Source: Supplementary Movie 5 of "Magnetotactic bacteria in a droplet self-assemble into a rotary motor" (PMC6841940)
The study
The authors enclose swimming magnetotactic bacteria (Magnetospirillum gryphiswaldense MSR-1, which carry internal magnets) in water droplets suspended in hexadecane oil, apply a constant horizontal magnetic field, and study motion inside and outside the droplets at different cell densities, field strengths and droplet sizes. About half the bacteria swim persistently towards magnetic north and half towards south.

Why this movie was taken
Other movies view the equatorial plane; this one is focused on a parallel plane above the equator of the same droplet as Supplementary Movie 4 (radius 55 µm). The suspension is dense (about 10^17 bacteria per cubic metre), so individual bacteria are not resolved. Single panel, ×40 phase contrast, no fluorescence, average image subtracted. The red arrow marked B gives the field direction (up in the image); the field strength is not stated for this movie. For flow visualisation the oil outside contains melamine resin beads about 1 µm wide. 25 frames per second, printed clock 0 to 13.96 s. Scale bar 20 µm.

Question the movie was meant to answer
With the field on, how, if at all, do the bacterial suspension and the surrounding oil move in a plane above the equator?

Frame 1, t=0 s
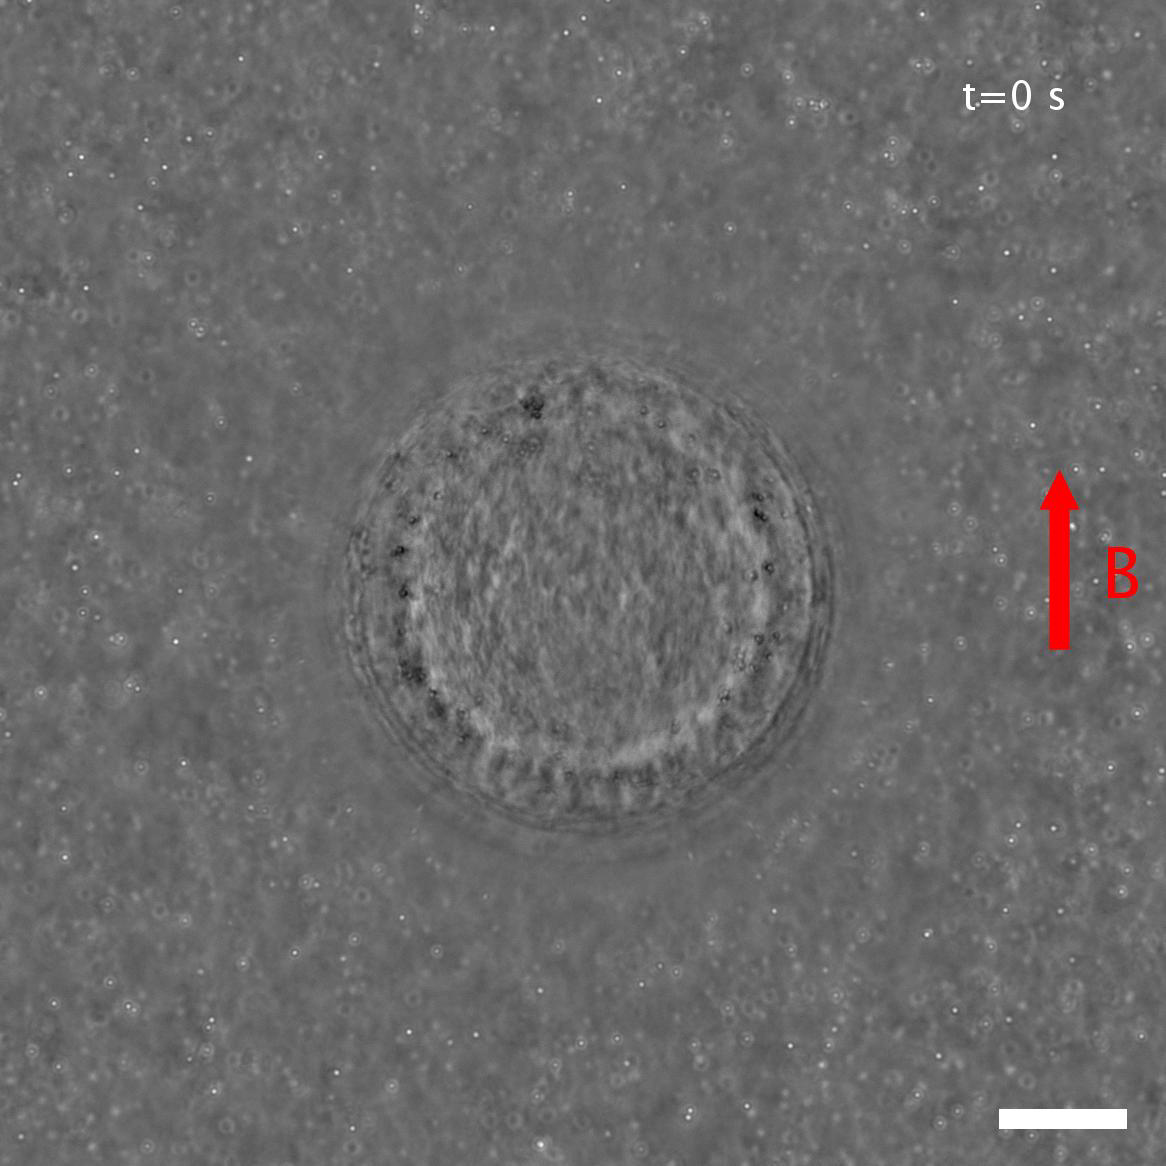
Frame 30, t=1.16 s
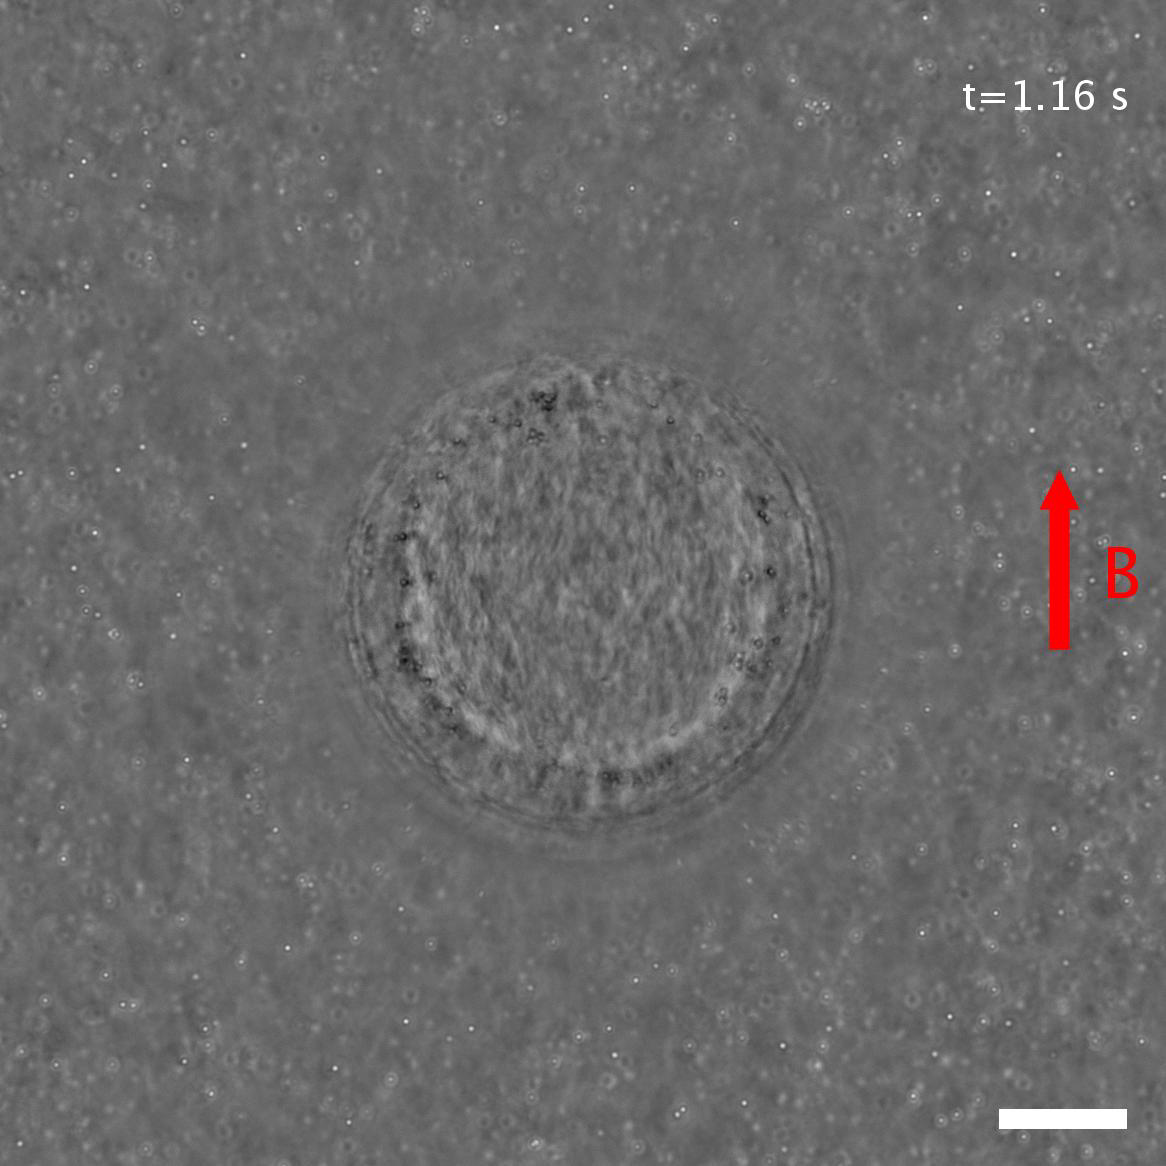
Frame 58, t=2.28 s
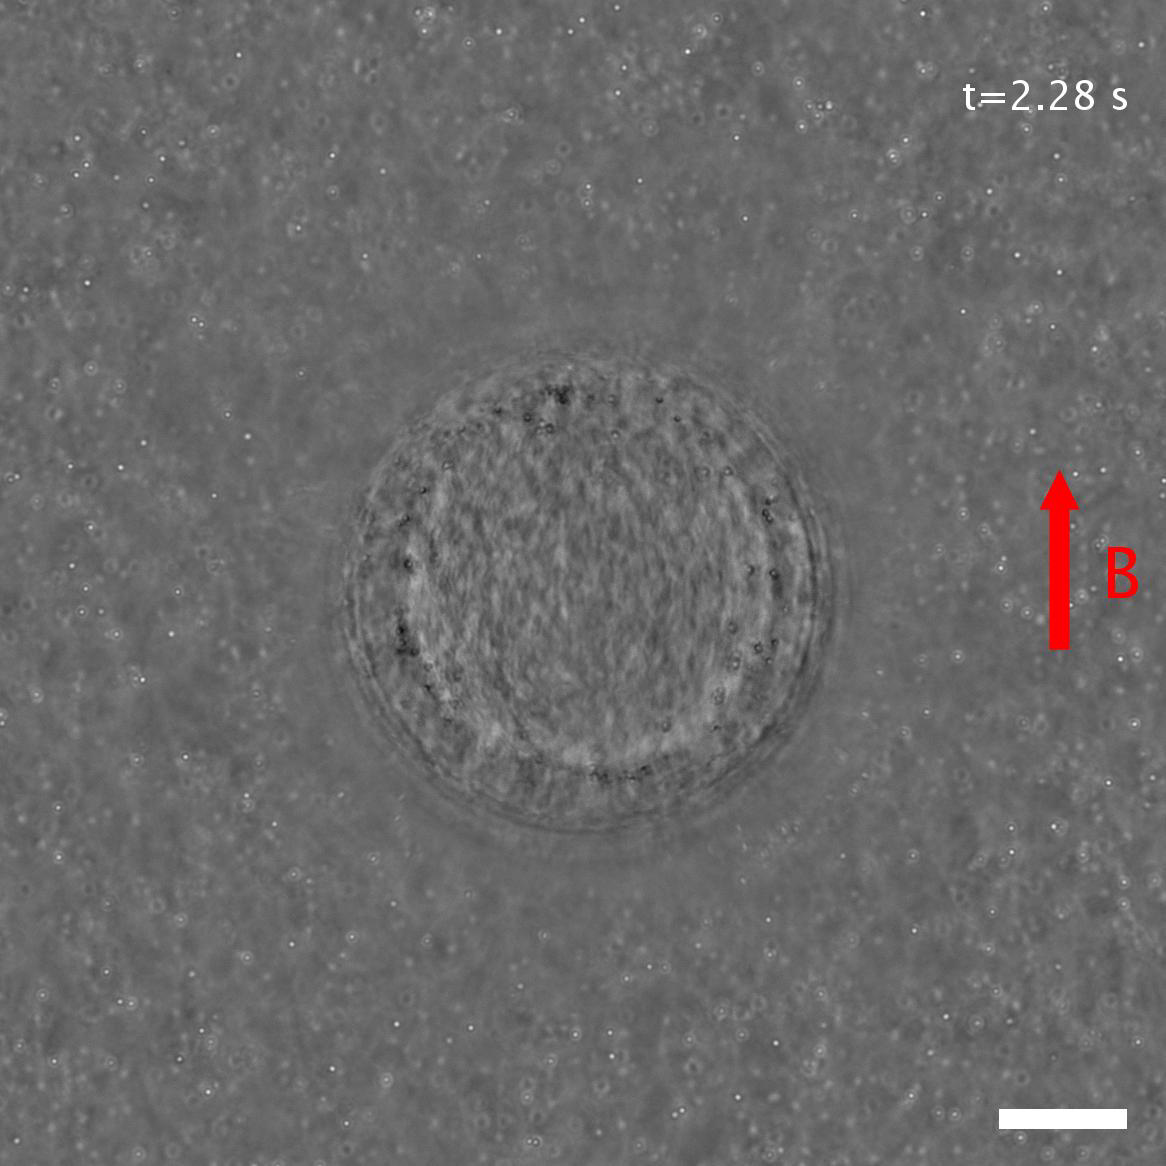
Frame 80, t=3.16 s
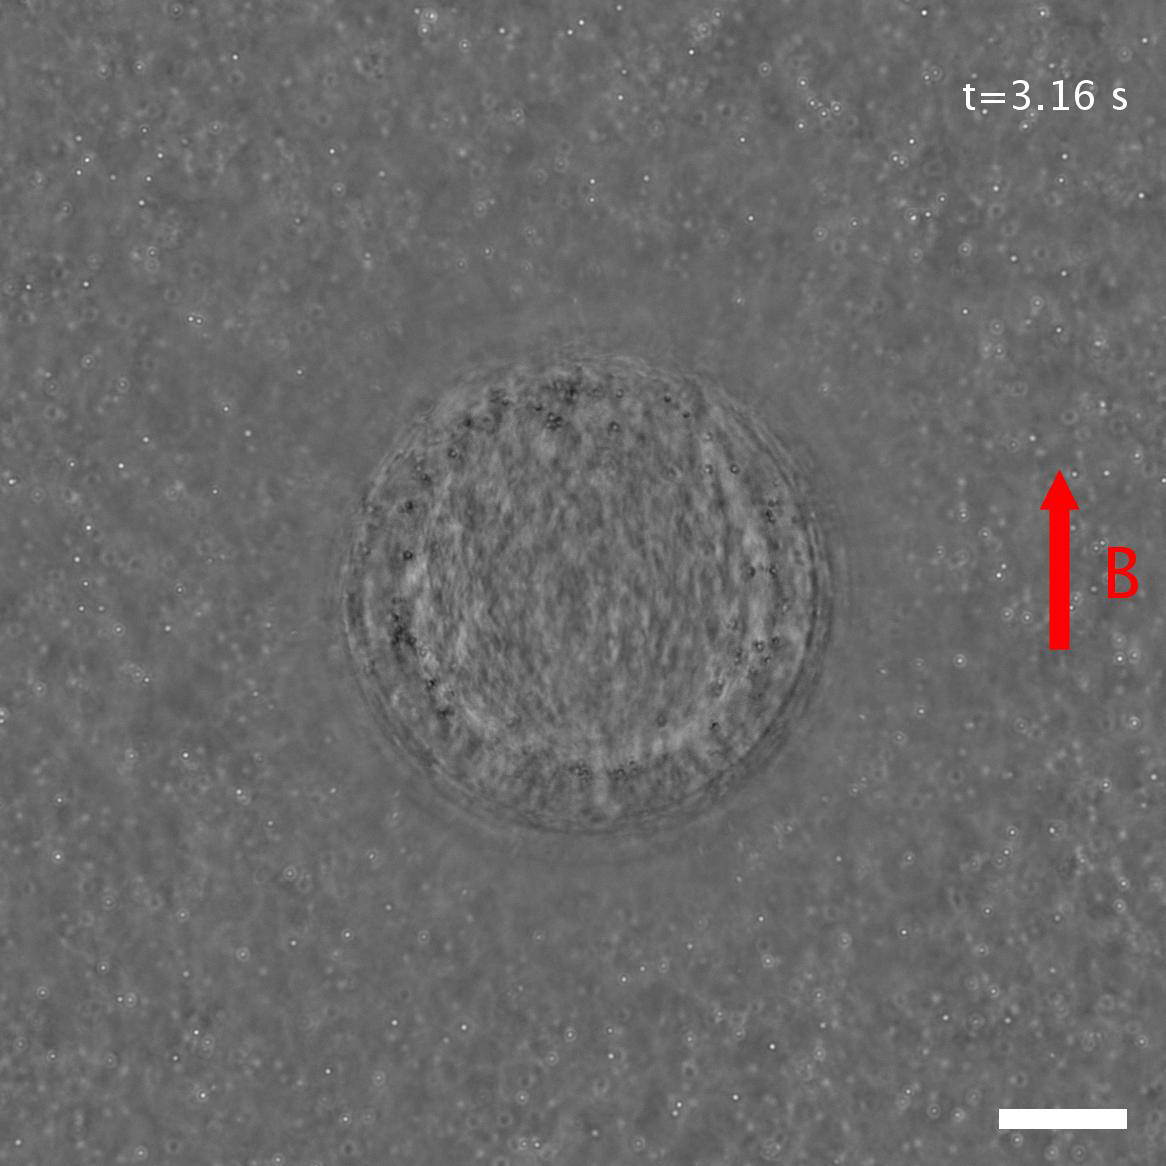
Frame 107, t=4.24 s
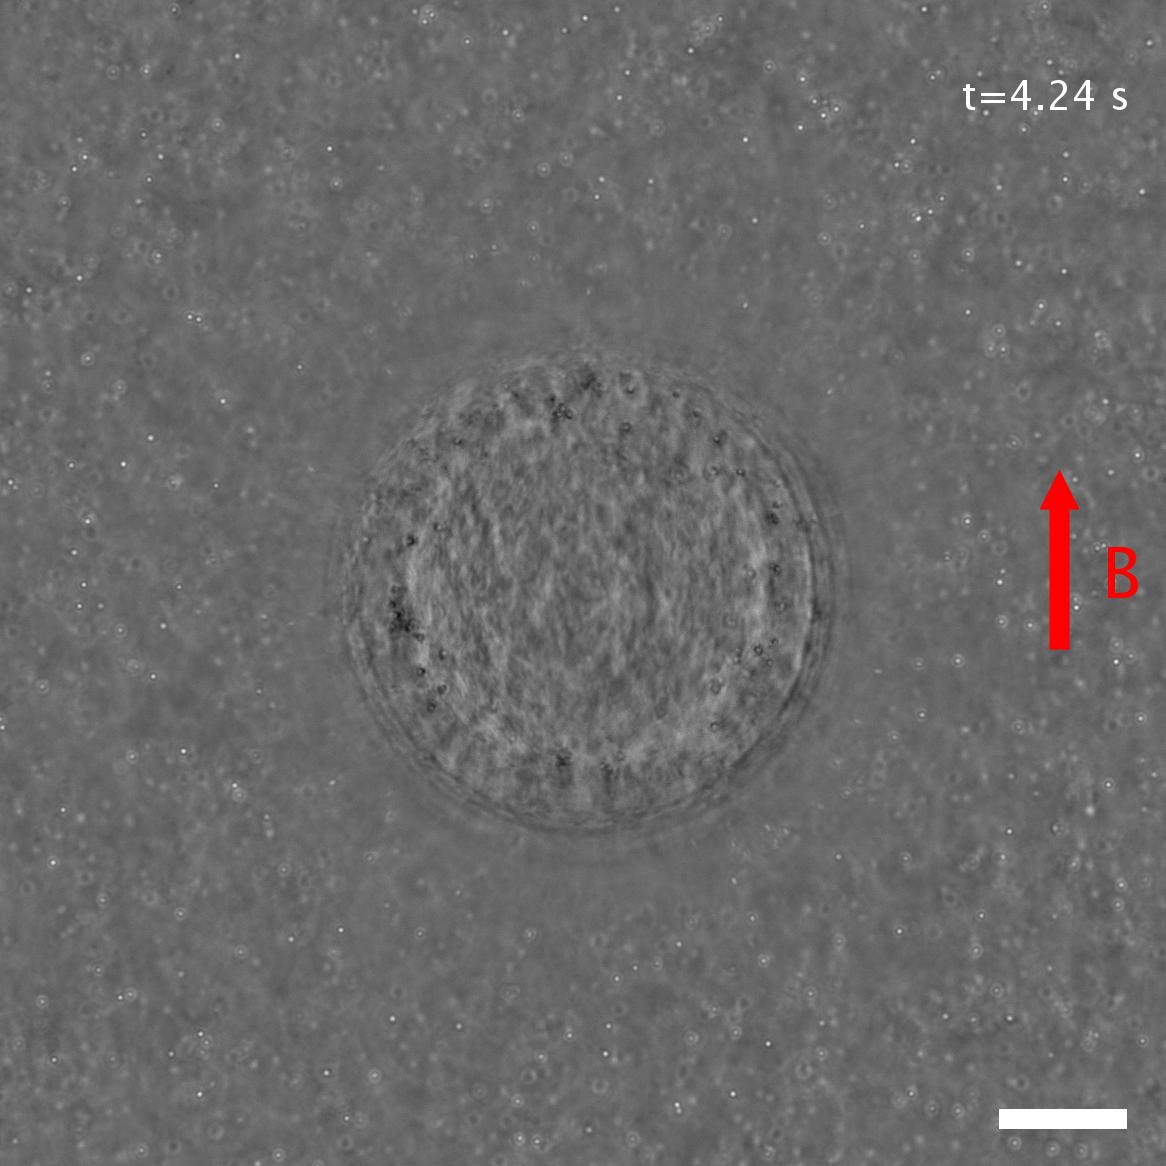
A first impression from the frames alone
Eastern rim specks stall while the oil beside them moves south, a mismatch the simple interface-drag picture does not explain. Seen (frames and my notes): western specks climb at about 2 µm/s and eastern specks hardly move, yet oil beads east of the droplet repeatedly shift south by up to about 1 µm per second, similar in size to the northward shift of oil on the west. The oil is therefore nearly symmetric and the specks are not. Established: tangential velocity is continuous across a water-oil interface, so tracers in the interface at the same height should move with the adjacent oil. Inference: the specks, which lie clearly inside the outline, may ride a higher part of the cap or sit inside the water. The northward component would then be a flow of the upper cap or of the suspension that the oil at the outline does not share. The alternative is an immobilised patch of interface in the east.

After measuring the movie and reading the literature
Droplet's upper surface also streams along the field
In one droplet of magnetic bacteria, specks on the eastern side of the upper surface seem stuck because the clockwise turning there is cancelled by a northward stream of the whole visible cap; the cause of that stream is not known.

The first reader saw specks inside the eastern rim standing still while oil beads beyond them moved south, and suspected a mismatch at the interface. Both motions are there. Specks climb at 1.7 µm/s in the west and have a median of zero in the east; about half the eastern tracks, 43 of 83, are slow, against 1 of 87 western. Strong eastern beads move south in 7 of 7 and 16 of 19 cases.

The eastern specks are not a separate stalled group. Northern and southern specks, where rotation gives no northward motion, go north in 105 of 114 tracks. The whole cap therefore turns clockwise at 1.01 µm/s and streams north at 0.91 µm/s, steadily through the movie. In the east the two cancel. This description, fitted on the first half, predicts the second half better than a frozen eastern patch or rotation alone. Eastern specks also drift east and turn around a stagnation point. The outline stays put and far oil hardly drifts.

Nor is the oil symmetric. At 47-55 µm it runs at 1.0 in the west and 0.44 µm/s in the east, and the difference fades further out. The nearest strong eastern beads lie about 9 µm outside the outline and two of them are slow. Bead numbers there are small. The authors place this plane 40 µm above the equator on an inverted microscope. I infer, without a depth measurement, that specks ride slightly higher than the focal plane, so no discontinuity at the interface is needed. The reader's upper-cap idea is supported; the immobile patch and the claim that oil does not share the flow are not.

The cause is unknown. A tilted spin axis would fit the cap at about 30 degrees and predicts a southward stream below the equator. Movie 6 has an opposite east-west imbalance, but its northern and southern specks show no consistent drift, and the equatorial Movie 4 has a faster west that tilt does not predict. A local flow of the upper cap is more likely.

The paper describes an axis along gravity and similar rotation in other planes, averages oil speed over angle, and prints streaks from this movie marked only clockwise. I found no report of the northward stream in what I read. It rests on one movie of one droplet; a z-stack of several droplets would settle it.

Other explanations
1. Tilted spin axis of the whole droplet: 0.2. For: a rigid-sphere fit to the cap gives 29-34 degrees, R2 0.70; Movie 6 E-W imbalance is opposite. Against: no consistent southward drift at north and south in Movie 6; the equator also has W>E; 30 per cent of variance unexplained.
2. Local flow of the upper cap (more north-seekers near the top, pole counter-flow, gravity or surfactant-driven surface flow; Span80 is in the oil): 0.7 together, none tested.
3. Immobilised eastern patch: 0.05. For: 43 of 83 eastern tracks are slow. Against: worse held-out error, smooth angular profile, eastern specks drift east and turn.
4. Stage or droplet drift: <0.02. Against: checks.
5. True slip between interface and oil: <0.03. Profile is gradual and tracked beads are not adjacent; the gap of about 9 µm was not measured.
6. Fringe or average-subtraction artefact: <0.05 for the sharp travelling specks; likely slows tracks at 32-40 µm.

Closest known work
Nearest: PMC6841940 (source, opened). Same droplet, same CW rotation above the equator, and its streak image is of this movie. New here: the quantified northward stream of the cap and of nearby oil, in one movie of one droplet.
PMC7419309 (opened at search terms): magnetotactic bacteria at a wall drive convection cells under a field perpendicular to it. Same: overturning flow without external force. Differs: capillary, field normal to wall, no rotating droplet.
PMC12407311 (opened at search terms): droplets roll on a wall under out-of-plane rotating magnetic clusters. Same: out-of-plane rotation of a droplet near a wall. Differs: driven clusters, and the droplet translates.
PMC9365388, PMC11929451: openings only, not opened; single-cell confinement and vortex reversal.

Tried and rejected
Whole-droplet tilt, lowered from 0.55 to 0.2 after the north/south test in Movie 6. Uniform-drift fits to Movie 6 (-0.23 to -0.28 µm/s at 44-48 µm) mainly reflect the E-W imbalance. Movie 6 core image correlation is poor. Movie 4 outline check saturated and is uninformative. A first tracking script returned nothing. Northern and southern predictions miss the flanks by about 0.3 µm/s. Not run: per-speck depth from defocus, Movie 7.

